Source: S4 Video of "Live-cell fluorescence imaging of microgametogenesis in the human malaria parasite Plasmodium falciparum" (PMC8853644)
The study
The authors develop a live widefield imaging workflow to follow how a male gametocyte of P. falciparum (NF54 strain), living inside a human red blood cell, turns into male gametes, and use it to test inhibitors.

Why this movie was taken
It is one of the basic recordings of the early part of the process; no inhibitor is mentioned. Cultured mature gametocytes were activated at room temperature in xanthurenic-acid medium. SiR-tubulin (magenta) labels microtubules, WGA-488 (green) the red blood cell membrane, and Vybrant DyeCycle Violet (blue) DNA, with signal proportional to DNA mass. Single merged panel; each frame is a maximum intensity projection of a z-stack (0.2 µm steps, typically 24-44 slices, 100x objective). Early-stage films in the study generally begin 1-2 min after activation and cover up to about 10 min, in bursts of up to 10 fluorescence frames alternating with brightfield, so time jumps are possible. Exact times and scale for this file are not given.

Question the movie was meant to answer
Do the parasite's microtubules, its DNA and the host cell membrane change in arrangement, shape or brightness after activation, and if so how and when?

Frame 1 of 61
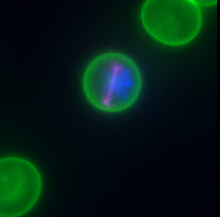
The living system here is a male *P. falciparum* gametocyte inside a human red cell. In a mosquito, cooling and xanthurenic acid trigger cGMP and calcium signalling. The parasite then rounds up, replicates its genome three times (1N to 8N) within an intact nuclear envelope, builds axonemes in its cytoplasm, and breaks out of the host cell to release up to eight flagellated gametes. This recording follows the early steps, with SiR-tubulin reporting microtubules, Vybrant Violet reporting DNA mass and WGA the host membrane.

The parasite already appears to be activated. Its microtubules form one straight, narrow bar about two-thirds of the host cell's width, with tubulin enriched at both ends, and no elongated falciform outline remains. The bar is most likely a mitotic spindle, its brighter ends probably marking the organizing centres that also nucleate axonemes. A short, faint fibre leaves the lower end at an angle to the bar, probably a first nascent axoneme: in fixed *P. falciparum*, short axonemes sit on basal bodies at both ends of the first spindle (PMC8789139). A remnant of the gametocyte's cortical microtubules is less likely, because the bar runs beside and partly across the DNA. The DNA is lumpy and lies mainly on one flank; its ploidy cannot be judged from one frame.

The host membrane is a continuous, nearly circular rim, so egress has not visibly begun. Neighbouring red cells lack parasite signal and provide a useful membrane reference.

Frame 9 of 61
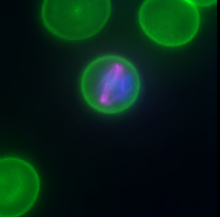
The parasite moves from a single spindle to a broader microtubule array because axonemes are probably growing in its cytoplasm. The start of that growth can be followed while the bar tilts at nearly constant length: the short fibre at the lower pole lengthens from roughly a sixth to a quarter of the host cell's diameter, with a smaller spur at the upper pole. Then, across an apparent recording gap (a new red cell has arrived), total SiR-tubulin rises by about half. Two fairly straight fibres, one from each pole, now meet over the DNA, the lower one running past the meeting point, while another descends from the upper pole along the opposite flank. Filaments leaving both poles beside a persisting bar fit axonemes nucleated by basal bodies linked to the spindle poles. The thickened poles could also include new spindles for the next mitotic round; a projection cannot separate these.

The DNA signal fades by about a third through the first burst, then recovers slightly across the gap, and looks more diffuse. Dye bleaching probably explains the fading, so it neither shows DNA loss nor rules out replication. The host membrane stays round and continuous, so assembly is proceeding before visible egress.

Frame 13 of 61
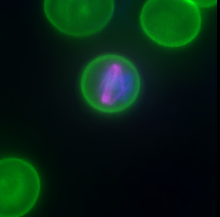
The parasite appears to be extending at least one axoneme. On the flank holding most of the DNA, the filament from the upper pole ended near its meeting point with the filament from the lower pole; it now shows a short stretch beyond that point, gained step by step over these few frames, while the lower filament keeps its own overshoot. A single bent spindle bundle would not overshoot like that, whereas axonemes growing from basal bodies at opposite poles would. Some of this may be a clearer viewing angle rather than new length, since the array also tilts slightly, and total SiR-tubulin hardly changes.

The pole-to-pole distance hardly changes, so the spindle is not visibly elongating. One pole has broadened into a blunt block, perhaps as organizing centres separate for the next mitotic round, but overlapping axoneme bases would look similar. The DNA stays between and beside the fibres without resolving into separate masses, and the host membrane remains intact and round.

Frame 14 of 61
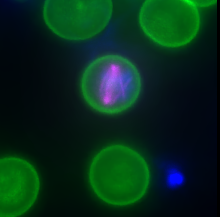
The parasite's axonemes are probably still lengthening across what looks like another recording gap, since a red cell has drifted in. On the DNA-rich flank, the two fibres now cross openly. The one from the upper pole runs beyond the crossing toward the opposite end of the cell, and the other's free end points out over the DNA toward the host membrane. Two separate filaments fit this better than one bent bundle, although a changed viewing angle could also lengthen the visible ends.

The central bar has become a broader, hazier array with a bowed fibre on its other flank, while tubulin stays concentrated at two poles about as far apart as before. The pole that looked like a blunt block is now more compact, which weakens my suggestion that its organizing centres were separating.

The intense DNA body beside the new red cell has no visible tubulin or WGA rim. It is probably a free nucleus or debris, not DNA released by this parasite, whose host membrane remains continuous.

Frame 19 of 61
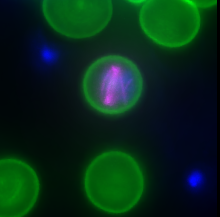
The parasite holds the same microtubule layout over this interval, which supports reading the crossing filaments as real, stable axonemes rather than a passing projection effect. The filament from the upper pole still runs well past the crossing toward the opposite host membrane, but its visible end moves back and forth between neighbouring frames without net advance, so no growth can be claimed here. Total SiR-tubulin is also level. The other filament's free end still overlies the DNA, but its link to the lower pole is now faint, so its origin there is less certain than I implied.

The poles stay about as far apart, so the spindle shows no elongation. The DNA neither brightens nor divides into separate masses, and the host membrane remains round and closed.

The lobed DNA body outside tumbles and drifts, and a second comes into focus near the parasite. Neither shows tubulin, so they are probably free nuclei or debris rather than gametes.

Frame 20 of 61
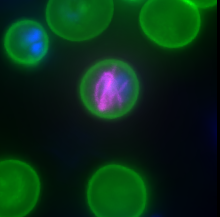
The parasite's axonemes now appear longer and better defined, after what is probably another recording gap (neighbouring cells and DNA bodies have been exchanged). The bowed fibre opposite the DNA stands clear of the central array, arching from one tubulin-rich pole to the other. On the DNA side, the two filaments form a plain X, and the one overlying the DNA can again be followed past the crossing toward the lower half of the array, easing my doubt about its origin. A faint strand also projects beyond the upper pole, where none was evident before. Together these suggest at least three or four axonemes elongating and curving in the cytoplasm, although refocusing could account for some of the added clarity.

The poles remain about as far apart, so axoneme growth seems to proceed without spindle elongation. The DNA stays diffuse and undivided, and the host membrane intact.

The new WGA-bound cell holds two bright DNA masses but no visible tubulin array; it is possibly another infected red cell.

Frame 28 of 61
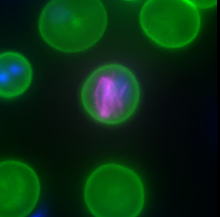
The parasite's axoneme bundle changes little through most of this interval, then looks broader and more fibrous after a probable recording gap (the neighbouring infected cell has jumped position). Until then the bowed fibre, the X and the strand beyond the upper pole all persist, so that strand is a real structure rather than a one-frame focus effect. In the latest frame SiR-tubulin is spread more evenly along the pole-to-pole array, with several roughly parallel fibres filling the space inside the bowed one. Total SiR-tubulin does not rise with this change, unlike the earlier gaps, when it climbed to more than twice its starting level. The broadening therefore fits a rearrangement or slight roll of existing fibres better than a clear addition of new ones, and a roll would also explain why the X is less open and the upper strand fainter. Slow assembly masked by bleaching remains possible.

The poles stay about as far apart, the DNA remains one diffuse mass beside and beneath the array, and the host membrane is closed.

The neighbour's two DNA masses shift as that cell rolls, so their changing separation need not mean nuclear division.

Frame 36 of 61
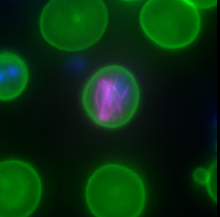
The parasite's host cell is losing its round shape, while the axoneme array inside barely changes. The WGA rim stays closed but lengthens roughly along the pole-to-pole axis and narrows across it: its length-to-width ratio goes from about 1.05 to 1.13, gradually at first and then with a step across a brief recording gap. Its outline area hardly changes, so this is a change of shape rather than swelling. Stiff axonemes pressing lengthwise could do this, although the tubulin-rich poles are hardly farther apart, so a slight roll or a change in the red cell itself is also possible.

On the DNA side, two filaments now meet in a sharp V, with a fainter strand running on below. This may still be the earlier X partly collapsed in projection, or an axoneme bending back on itself. The bowed fibre and the strand beyond the upper pole persist, and the lower pole splays into several fibres, as expected if several axonemes share a base there.

The DNA remains a dim, undivided mass beside the array. Another DNA body, seen over a neighbouring red cell until the gap, lies outside it afterwards. If it is the same body, it was above or below that cell, not infecting it.

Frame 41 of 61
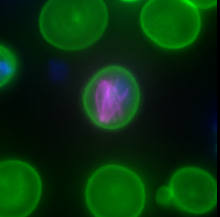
The parasite holds its axoneme array nearly steady over this interval, so any further assembly is too small to separate from focus and tilt. The bowed fibre, the strand beyond the upper pole and the V over the DNA all persist. That persistence makes the V a lasting arrangement of filaments, although I still cannot tell two crossing axonemes from one that bends. The fibres splaying from the lower pole look slightly more spread, which is only weak evidence of growth.

The host cell stays oval and gains only a little more elongation (length-to-width about 1.16), while the poles keep their spacing. A slow continuing deformation is therefore possible, but the array is not lengthening with it, so axonemes steadily stretching the cell are not demonstrated. The WGA rim is still closed, and the DNA is still one dim, undivided mass.

The neighbouring cell's two DNA masses repeatedly overlap and separate, which fits that cell rolling. A drifting red cell carries a small WGA-bound bleb or vesicle without tubulin or DNA, probably unrelated to gametogenesis.

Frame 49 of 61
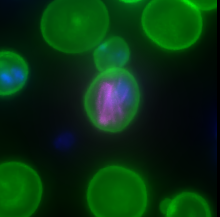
The parasite is still enclosed, with its axonemes holding their arrangement while its host cell becomes more distinctly oval. The rim's length-to-width ratio rises from about 1.15 to just over 1.2, mostly across a recording gap early in this interval and before any other cell touches it, so contact did not start the change. The rim stays closed and the poles keep their spacing.

On the DNA side, the V now opens into a crossing again: the filament from the upper pole continues past the junction toward the lower host membrane, while the other runs from over the DNA into the lower array. This favours two crossing axonemes over one that bends back, although a small tilt may be what makes the crossing visible. The bowed fibre and splayed lower pole persist, and a strand beside the upper pole now lies along the DNA.

The DNA, fading until that gap, is about a fifth brighter after it and more concentrated beside the upper half of the array. It stays undivided. Fresh dye binding between bursts, refocusing or compaction could cause this, so replication remains possible but not shown.

The small WGA-bound body touching the host cell appears only in the latest frame and carries weak DNA spots but no visible tubulin. It is probably a cell or fragment that drifted in, rather than an egress bleb or gamete.

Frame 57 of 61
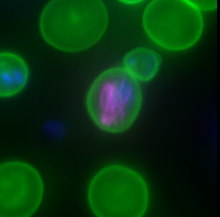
The parasite remains enclosed with its axonemes in nearly the same arrangement, so it shows no clear lengthening and no sign of egress. The bowed fibre, the splayed lower pole, the crossing and the two filaments flanking the DNA persist. SiR-tubulin dims slightly and smoothly without the fibres losing definition, which fits dye bleaching rather than disassembly. The DNA stays one undivided mass. It fades within each run of frames alongside the DNA of the neighbouring infected cell, so the fading is mostly bleaching and gives no evidence for or against a further round of replication.

The small WGA-bound body at first keeps its place against the host cell, then appears on another part of the rim after a recording gap, turning as its own rim sharpens. The bright WGA patch is found wherever the two cells meet, so the patch is probably two overlapping membranes rather than a local change in the host membrane. This supports a separate adhering cell or fragment, not an egress bleb. The host rim itself remains oval and closed.

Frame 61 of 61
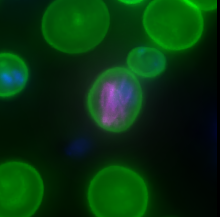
The recording ends with the parasite inside an intact host cell and its axonemes still in place, so gamete assembly has not visibly led to egress. The bowed fibre, the splayed lower pole, the crossing beside the DNA and the filaments flanking the DNA all persist through these last frames.

The small WGA-bound body turns and slides partly away, its DNA spots moving with it. The bright patch at the contact fades as the overlap shrinks, leaving a smooth host rim, which strengthens the case for a separate cell or fragment.

Across the movie, the clearest change is microtubular: one bar with a short side fibre became several long fibres, and total SiR-tubulin more than doubled early on before levelling off and slowly fading. Later, the host cell turned from round to oval, about a fifth longer than wide. The DNA remains one undivided mass, now densest beside the upper half of the array. Its dye fades within bursts and partly recovers between them, leaving replication unresolved, and neither egress nor flagellar beating is seen.

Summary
A male *P. falciparum* gametocyte, once activated, must replicate its DNA, build axonemes in its cytoplasm and escape its red cell. The file gives no clock, so I can only time events by frame, and repeated recording gaps make the intervals uneven.

At frame 1 the parasite is already rounded. Its microtubules form one narrow bar with tubulin-rich ends, probably a mitotic spindle beside the DNA, and a short side fibre at one pole lengthens through frame 8. By frames 9–14 a broader array has a fibre on one flank and two crossing filaments over the DNA, probably axonemes growing from basal bodies near the spindle poles. Total SiR-tubulin rises about 2.4-fold by frame 20, mostly across three gaps, then levels off and slowly fades. The array's length changes little throughout, so growth shows as more and longer fibres rather than as separating poles.

From about frame 28 to frame 49 the host cell turns from round to oval. At frame 61 it is still closed, with no visible egress or flagellar beating.

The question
The movie answers it partly. Microtubules clearly change: the single bar with a nascent side fibre (frames 1–8) becomes a brighter, multi-fibre array (frames 9–20), looks more evenly spread at frame 28 without gaining total signal, then keeps its layout to frame 61. The host membrane changes shape, from nearly circular (length-to-width 1.02 at frame 1, 1.05 at frame 28) to oval (1.13 at frame 36, 1.2 from frame 43), with a continuous rim and almost no change in outline area. WGA dims only slightly, as does the rim of an uninfected neighbour, so that is probably bleaching. The DNA goes from lumpy and bright (frame 1) to dimmer and more diffuse by frame 14, and later concentrates beside the upper half of the array without dividing. Its signal falls within bursts and often recovers partly between them, most strongly at frame 43. Bleaching explains the falls; the recoveries could be fresh dye, refocusing or new DNA, so replication is neither shown nor excluded. Activation itself and exact timing are not visible.

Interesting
First, the densest DNA stays on one flank of the array throughout, although dimmer DNA also lies under it. The nucleus may be displaced by the axonemes, or only part of it may be engaged by the spindle. I am moderately sure of the asymmetry but unsure of its cause. Labelling the nuclear envelope and kinetochores, with 3D reconstruction, would test this.

Second, tubulin is concentrated at two poles at frame 14 but spread more evenly along the array from frame 28, after total tubulin has stopped rising. The spindle may be giving way to axonemes, or axonemes may simply be masking it. My confidence is low to moderate. Expansion microscopy of timed samples, with centrin, basal-body and kinetochore markers, could separate spindles from axonemes.

Third, the host cell lengthens roughly along the array's axis although the array itself does not, and it does so after the main rise in tubulin and without a measurable increase in outline area. In *P. berghei*, host-cell swelling is an early sign of egress (PMC5824807), but no such swelling is seen here. Stiff axonemes may deform the cell, or its cytoskeleton may be weakening before egress; rolling is also possible. My confidence in the shape change is high, in its cause low. Measuring 3D shape in many cells, with and without blocked axoneme assembly or egress, would distinguish these.

